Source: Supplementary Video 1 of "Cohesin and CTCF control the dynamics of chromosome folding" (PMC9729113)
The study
The authors image chromosomal locations in living mouse embryonic stem cells, and use inducible degradation of RAD21 (cohesin), CTCF or WAPL to test what these proteins do to chromosome motion and contacts.

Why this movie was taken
It follows the cell system during auxin treatment. Both copies of the question's markers are in one clonal line: RAD21 carries an auxin-inducible degron (AID) and eGFP (green); TetO arrays flanked by three CTCF motifs (3xCTCF-TetO), inserted at random genomic sites, are bound by TetR-tdTomato (magenta). Cells receive 500 µM auxin. Panels, left to right: composite, Rad21-AID-eGFP, 3xCTCF-TetO. Images are deconvolved maximum intensity projections of z-stacks, 50 ms exposure per channel. Scale bars 20 µm. The printed clock runs from 00:00:00 to 01:30:00 (read as h:min:s); the caption instead says 30 min at 10 s intervals, so the true frame interval is unsure.

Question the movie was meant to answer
How do the RAD21-eGFP signal and the TetO signal behave over time in cells given auxin?

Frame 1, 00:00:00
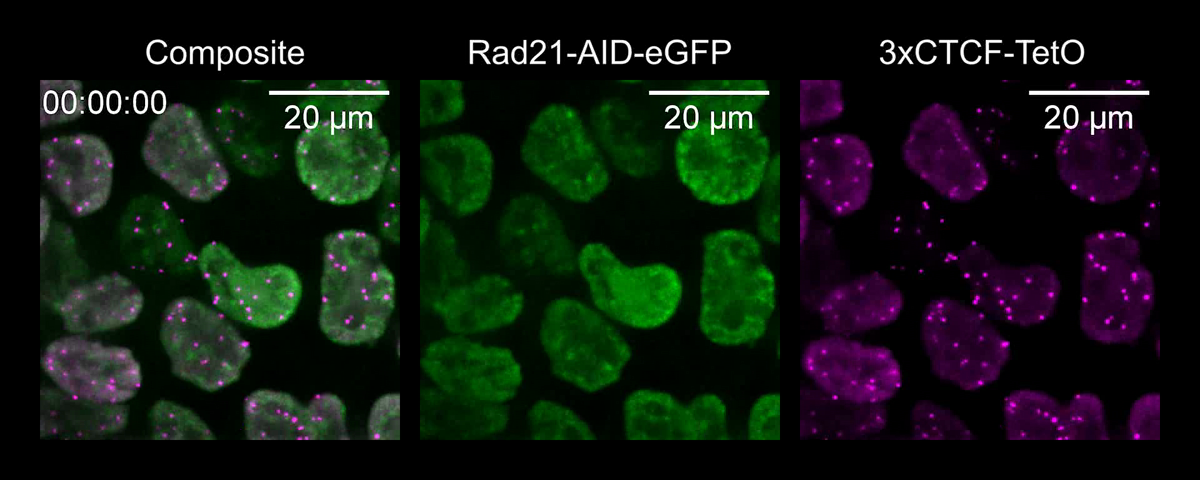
These embryonic stem cells still hold plenty of cohesin, the ring complex that extrudes chromatin loops and holds sister chromatids together. RAD21 is the subunit that closes the ring. From other work, extruding cohesin tends to stall at CTCF bound in the right orientation, so each 3xCTCF-TetO insertion is both a potential loop anchor and a visible landmark. Auxin should make the TIR1 ubiquitin ligase bind the AID tag and send RAD21 to the proteasome, testing whether the loci persist, and how they move, without cohesin.

At clock zero, RAD21-eGFP fills the nuclei and is nearly absent from the cytoplasm. It is uneven, sparing rounded pockets that are probably nucleoli. Its level differs between cells: the lobed nucleus is bright and rather smooth, the large round one is clumpy, especially near its rim, and the dim nucleus beside the lobed one already carries compact RAD21 spots. Cell-cycle stage could explain this, as could expression level or depth in the projection.

TetR-tdTomato marks many separate TetO foci per nucleus, over a diffuse haze that is probably unbound TetR. A few nuclei show foci with almost no haze, suggesting little spare TetR. RAD21 does not obviously concentrate at the foci, as expected if few complexes sit at any one site. Degradation is not yet evident, and this frame is the baseline.

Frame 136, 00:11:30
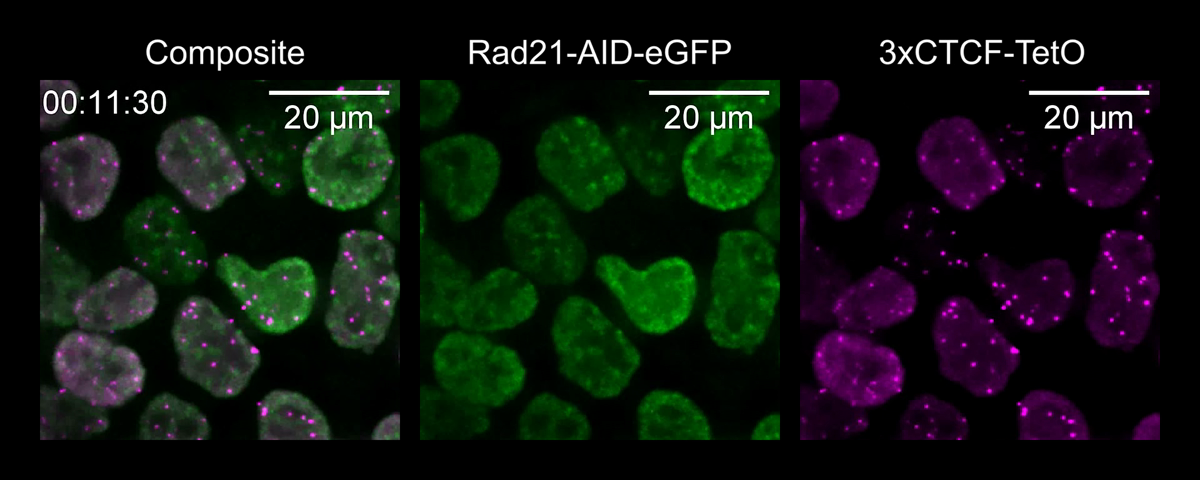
RAD21 degradation has begun in some cells and scarcely in others. The elongated nucleus beside the lobed one has lost nearly a fifth of its RAD21-eGFP and the nucleus near the upper left edge about a quarter, while the dim spotted nucleus and several others hold close to their starting level. The lobed nucleus loses about 15% and stays bright and fairly smooth. A slow, unequal start would be expected, since TIR1 must ubiquitinate each molecule and its amount probably varies between cells; on the caption's 30 min scale, under 4 min have passed.

The compact RAD21 spots are part of the starting pattern rather than a response to auxin. In the dim nucleus they are present from clock zero and keep the same contrast against the nucleoplasm, so nothing here shows cohesin being redistributed. They could be cohesin concentrated on particular chromatin, perhaps pericentromeric heterochromatin, but no marker tests that.

Most RAD21 spots do not overlap TetO foci, so they are unlikely to mark cohesin stalled at the inserted CTCF sites. TetR stays bound: the foci persist, shifting together as nuclei turn and the lobed one reshapes. That whole-nucleus motion must be subtracted before judging how cohesin affects the loci.

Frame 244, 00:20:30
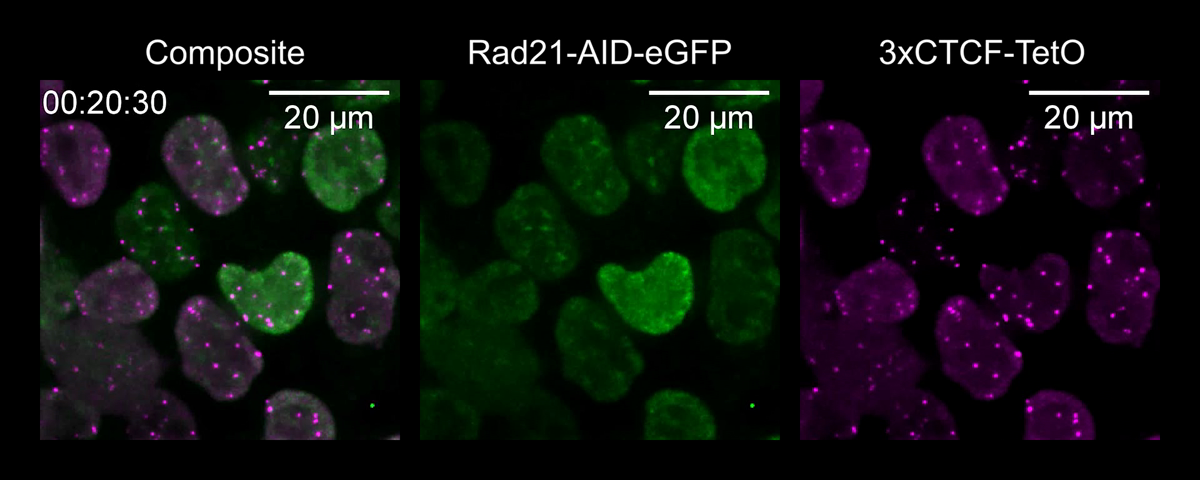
RAD21 is now being lost in bulk, although unequally between cells. RAD21-eGFP falls gradually in most interphase nuclei, notably the elongated one beside the lobed nucleus, which is down to about half, while TetR-tdTomato there barely changes. The lobed nucleus stays bright and almost flat over this interval, so uniform bleaching cannot explain the loss; it may have less active TIR1. Where nuclei carry RAD21 spots, spots and nucleoplasm dim roughly in proportion, so the spots do not mark a clearly protected pool.

Separately, the lower-left cell appears to have entered mitosis. Its diffuse TetR begins to leave the nucleus at 00:15:30 and fills the cell by 00:16:00, while RAD21-eGFP stays nuclear until 00:16:30 and spreads only at 00:17:00. The lag spans two to three time points, so it is biological: probably the envelope first becomes leaky to small, unbound TetR and only later lets out the bulkier, partly chromatin-bound cohesin. The cell's RAD21 dimming is therefore partly dilution into the cytoplasm, and cannot all be read as degradation. TetO foci remain there, so TetR still holds its arrays. The large round nucleus loses its RAD21 clumps, perhaps as cohesin unloads before mitosis, or simply as the nucleus turns.

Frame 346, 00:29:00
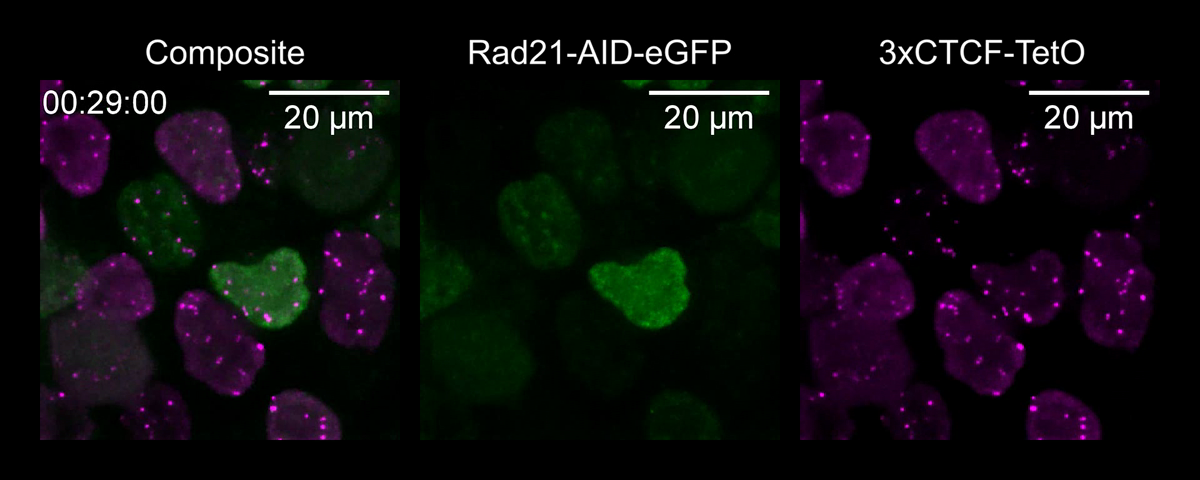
RAD21 degradation is now nearly complete in many interphase cells. The elongated nucleus beside the lobed one, and the nucleus on the lobed one's other side, lose almost all RAD21-eGFP, while their TetR haze and foci persist. TetR therefore still holds the arrays without detectable cohesin. Three nuclei lag: the lobed one dims only modestly, the spotted one keeps most of its signal and its spots, and one at the left edge barely changes. All three have less TetR haze than most neighbours, so TIR1 and TetR may both be poorly expressed there, although a small low-haze nucleus also loses RAD21. In other mouse embryonic stem cell degron lines, the auxin receptor is expressed patchily and cells that silence it retain tagged RAD21 (PMC8599953).

The large round cell appears to enter mitosis. Its TetR haze has spread and faded by about 00:21:30 with RAD21 still nuclear, then RAD21 abruptly spreads through the cell by 00:23:00, so its dimming is again largely dilution. This favours prophase cohesin unloading for its earlier loss of clumps. TetR leads RAD21 by one to two printed minutes here, as in the lower-left cell, which supports a nuclear envelope that fails to small, unbound proteins first.

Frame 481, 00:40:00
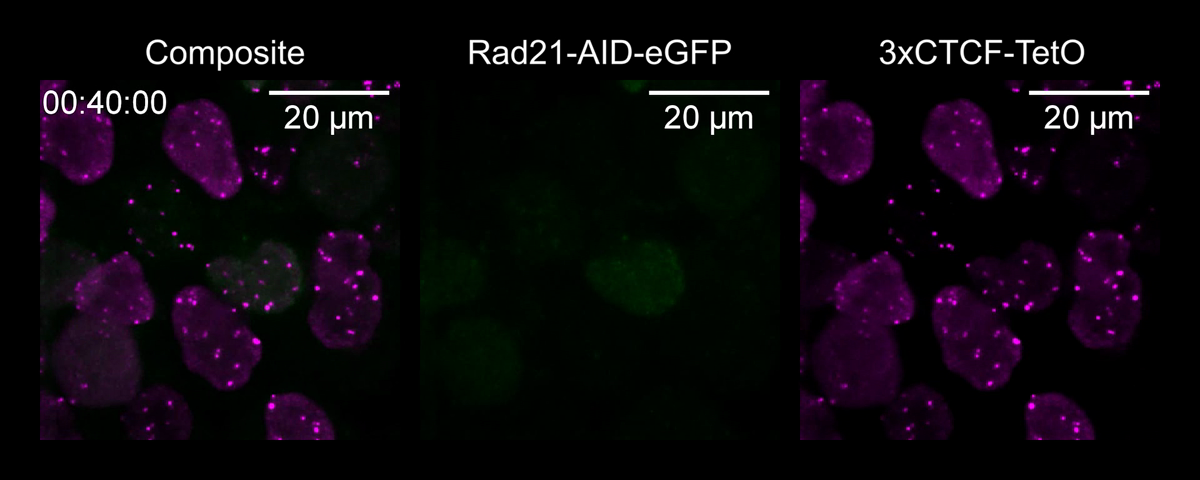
RAD21 degradation now reaches the cells that lagged. The lobed nucleus falls steadily and faster than before, reaching about half its starting RAD21-eGFP by 00:34:00 and only a faint, even residue, about a fifth, by 00:40:00. The spotted nucleus and the left-edge nucleus follow nearly the same course, reaching half at about 00:34:00 and 00:36:00. The spotted nucleus's spots stay recognisable until about 00:36:30, fading in step with its nucleoplasm, so they show no separate, longer-lived pool. TIR1 is therefore probably active in all three cells, but scarce relative to RAD21 or late to engage it. Starting RAD21 level alone does not explain the lag, since the lobed nucleus began brightest and the spotted one among the dimmest.

The lower-left mitotic cell rounds up and shrinks in outline, and its RAD21 halves while its TetR haze stays level, so dilution no longer explains the loss. Degradation evidently continues after the envelope breaks down, although some bleaching of eGFP cannot be excluded. The other presumed mitotic cell dims further too.

TetO foci persist in the interphase nuclei with little loss of TetR signal, including in the spotted nucleus. TetR binding therefore does not require normal cohesin levels, and the loci remain trackable for measuring motion after RAD21 loss.

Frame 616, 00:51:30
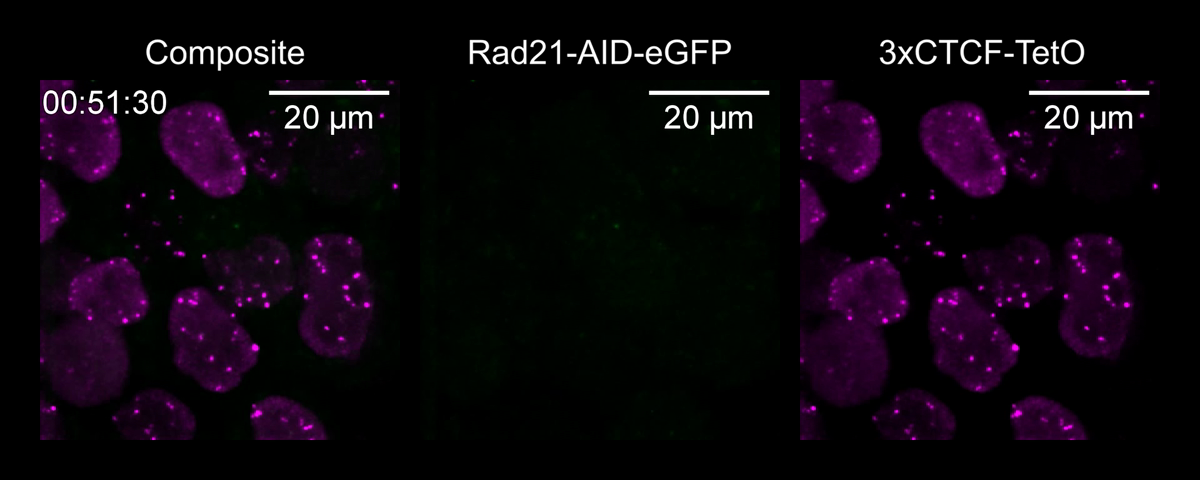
The last detectable RAD21 is cleared: the lobed nucleus loses its faint, even RAD21-eGFP residue, mostly by about 00:48:00, and by 00:51:30 every nucleus is near background. This nucleus held an almost flat signal from about 00:12:00 to 00:26:00 under the same illumination while its neighbours faded, so degradation explains its late fall better than bleaching. The two presumed mitotic cells also fade to near background; in the lower-left one, TetR haze stays level meanwhile. Small amounts of RAD21 below detection could remain.

TetR-tdTomato stays on its arrays, including in the spotted nucleus and the lobed one. The foci largely keep their arrangement within each nucleus, so chromosomes show no gross dispersal without detectable cohesin. Some neighbouring foci merge and separate again, probably through local locus motion or overlap in projection; this alone does not show lost sister cohesion.

Neither presumed mitotic cell visibly divides. Losing cohesin can stall mitosis by activating the spindle checkpoint, and in fly embryos even partial cohesin decay lengthens mitosis (PMC6168270), but with the uncertain clock this may simply be normal duration.

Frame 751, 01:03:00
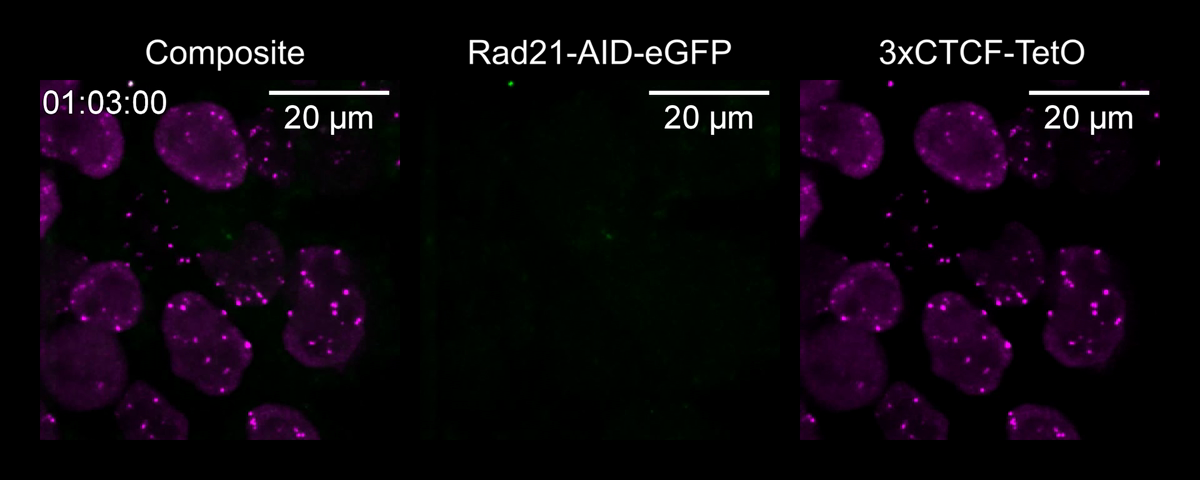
The cells have reached a cohesin-depleted steady state: RAD21-eGFP stays near background in every nucleus and does not recover, so degradation probably keeps pace with new RAD21 synthesis. The faint specks left in that channel do not outline any nucleus and are not evidence of returning cohesin; the most persistent one wanders beside the lobed nucleus and is probably an autofluorescent granule.

TetR stays bound to its arrays, including in the spotted and lobed nuclei. The nuclei deform slowly: the elongated nucleus becomes more pear-shaped, one half widening from about 12 to 13.5 µm while its projected area hardly changes, and the lobed one pushes out a more pronounced bulge, perhaps through cytoskeletal forces or pressure from neighbours. Their foci largely move with them, and the cluster along one edge of the lobed nucleus persists. Over this, close foci shift locally, as where a streak in the spotted nucleus resolves into separate points, probably combining chromatin motion with changing overlap in projection.

The lower-left presumed mitotic cell stays round, with TetR still diffuse and no visible anaphase. This is compatible with mitotic delay, but does not prove it.

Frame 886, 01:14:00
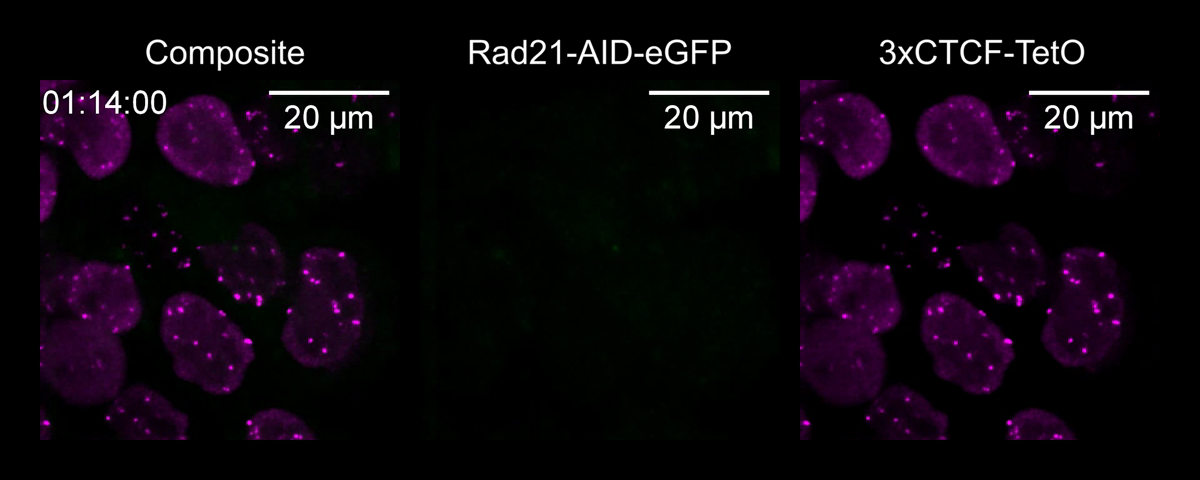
The cells remain in the cohesin-depleted state, and the change now lies in how chromatin and nuclei move. No nucleus regains detectable RAD21-eGFP: the brief flashes in that channel vanish at once, and the one lasting speck sits beside the lobed nucleus rather than filling it. TetR still holds its arrays in every interphase nucleus.

In the spotted nucleus, several foci repeatedly appear as close pairs whose spacing and angle change. The lowest pair opens into a small arc by about 01:10:30. These could be replicated sister loci held less tightly without cohesin, but neighbouring insertions or overlap in projection would look similar, and there is no untreated control here.

Its uppermost foci move slightly inward while the overall arrangement persists. The lobed nucleus keeps its pointed end, with a focus at the tip, and its edge cluster regroups rather than dispersing, so nuclear deformation still contributes to locus motion.

The lower-left presumed mitotic cell still shows no anaphase, which again suggests delay without proving it.

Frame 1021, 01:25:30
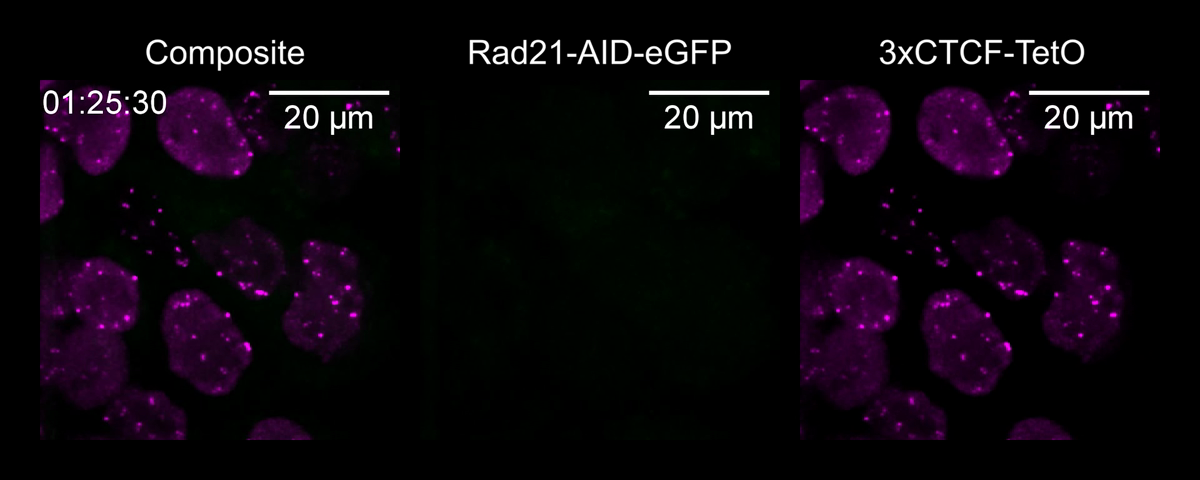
Cohesin depletion holds: no nucleus regains detectable RAD21-eGFP, so degradation is probably still matching synthesis. TetR stays on its arrays, and the remaining change is mechanical, with nuclei reshaping and chromatin moving inside them.

The spotted nucleus probably lengthens. Its uppermost focus moves gradually outward by about 3 µm while the lowest group hardly shifts, reversing the earlier inward drift. Cytoskeletal pulling or nuclear tilting could do this, so such spreading should not be read as looser chromatin after RAD21 loss. The edge cluster of the lobed nucleus regroups into a short row but stays together. The elongated nucleus becomes more irregular, and the nucleus beside the lower-left mitotic cell rounds up, yet both keep TetR haze inside, so their envelopes appear intact.

The lower-left presumed mitotic cell looks fainter and less sharply outlined, but shows no anaphase. Prolonged checkpoint arrest remains possible, though drifting out of focus could explain the fading.

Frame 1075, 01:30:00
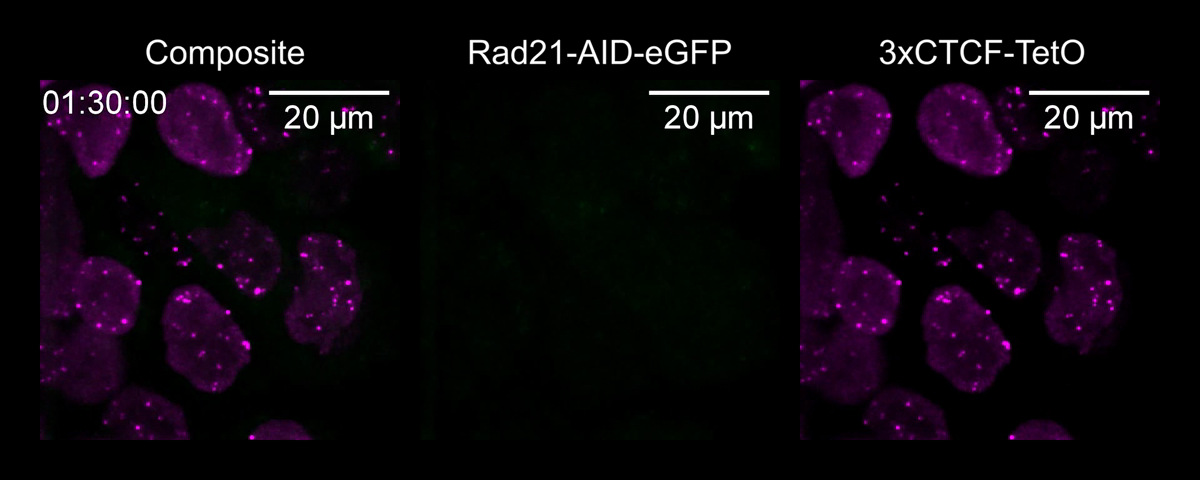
A cell at the left edge probably enters mitosis without detectable cohesin. Its TetR haze is confined to a compact nucleus until about 01:26:00, then by 01:27:00 fills a much larger area and dims, as expected when the nuclear envelope breaks down and unbound TetR dilutes into the cytoplasm. Interphase nuclear rupture could also release TetR, but the sudden, nearly complete spread resembles the two earlier presumed mitotic entries. At least two foci remain visible there afterwards. RAD21 loss therefore probably does not block mitotic entry, which fits its main mitotic role being to hold sisters together until anaphase. The lower-left cell still shows no anaphase.

RAD21-eGFP stays near background everywhere else too. The spotted nucleus keeps its overall arrangement while close foci shift locally, and the lobed nucleus's edge row tightens into a clump. Across the movie, auxin removes detectable RAD21 at different rates between cells, while TetR remains on its arrays.

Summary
Auxin lets the TIR1 ligase recognise the AID tag and send RAD21, the subunit that closes the cohesin ring, to the proteasome. TetR-tdTomato carries no degron and keeps marking the inserted loci. RAD21-eGFP starts nuclear and unequal between cells, with compact spots already present in some nuclei (00:00:00). By 00:11:30 some nuclei have lost about a fifth to a quarter while others are unchanged, and by 00:20:30 most interphase nuclei have dimmed. Many are nearly empty by 00:29:00. The lobed, spotted and left-edge nuclei lag, falling mainly after about 00:28:00 and reaching half at about 00:34:00 to 00:36:00, against about 00:17:00 to 00:27:00 in the others followed. All are near background by 00:51:30, without recovery through 01:30:00. TetO foci persist, largely keeping their arrangement while nuclei deform and close foci shift locally. Two cells probably enter mitosis, at about 00:15:30 and 00:21:00, diluting first their TetR and one to two printed minutes later their RAD21 through the cytoplasm; a third probably follows near 01:26:30, without detectable RAD21. The order is secure, but if the caption's 10 s interval is right, real times are one third of those printed.

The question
RAD21-eGFP falls from strong nuclear signal to near background, asynchronously between cells, and stays there. TetO foci persist; diffuse TetR changes far less than RAD21 in interphase nuclei, though the lobed nucleus loses roughly 40% of its haze. The frames at 00:00:00, 00:20:30 and 00:51:30 show the loss, and 01:14:00 and 01:30:00 show that it lasts. The movie answers clearly for signal behaviour. It answers only partly for rate and cause: the clock is uncertain and there is no untreated control. The lobed nucleus's nearly flat signal from about 00:12:00 to 00:26:00, while neighbours fade, argues against uniform bleaching as the main cause. The movie cannot show whether cohesin loss changes locus mobility, because nuclear deformation and projection are mixed into the motion.

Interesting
1. The slowest RAD21 loss occurs in three nuclei with less TetR haze than most. TIR1 and TetR expression may vary together, leaving TIR1 scarce; patchy auxin-receptor expression is known in other mouse embryonic stem cell degron lines (PMC8599953). Confidence is low: few cells, and a small low-haze nucleus loses RAD21 earlier. Measuring TIR1 and TetR per cell against RAD21 half-life would test this.

2. In the two cells that enter mitosis while RAD21 is still detectable, TetR leaves the nucleus two to three time points before RAD21. The envelope may become leaky to small, unbound proteins before bulky or chromatin-bound cohesin can escape. Confidence is high in the order, moderate in the cause. Free fluorescent proteins of graded size, with a lamin or pore marker, would test this.

3. The lower-left cell shows no anaphase for about 75 printed minutes after presumed mitotic entry, and loses its RAD21 while its TetR stays level. Losing cohesion may sustain the spindle checkpoint; partial cohesin decay lengthens mitosis in fly embryos (PMC6168270). Confidence is low: 75 minutes could be 25, and phototoxicity is possible. A DNA dye, untreated controls and an MPS1 inhibitor, which should release checkpoint arrest, would test this.

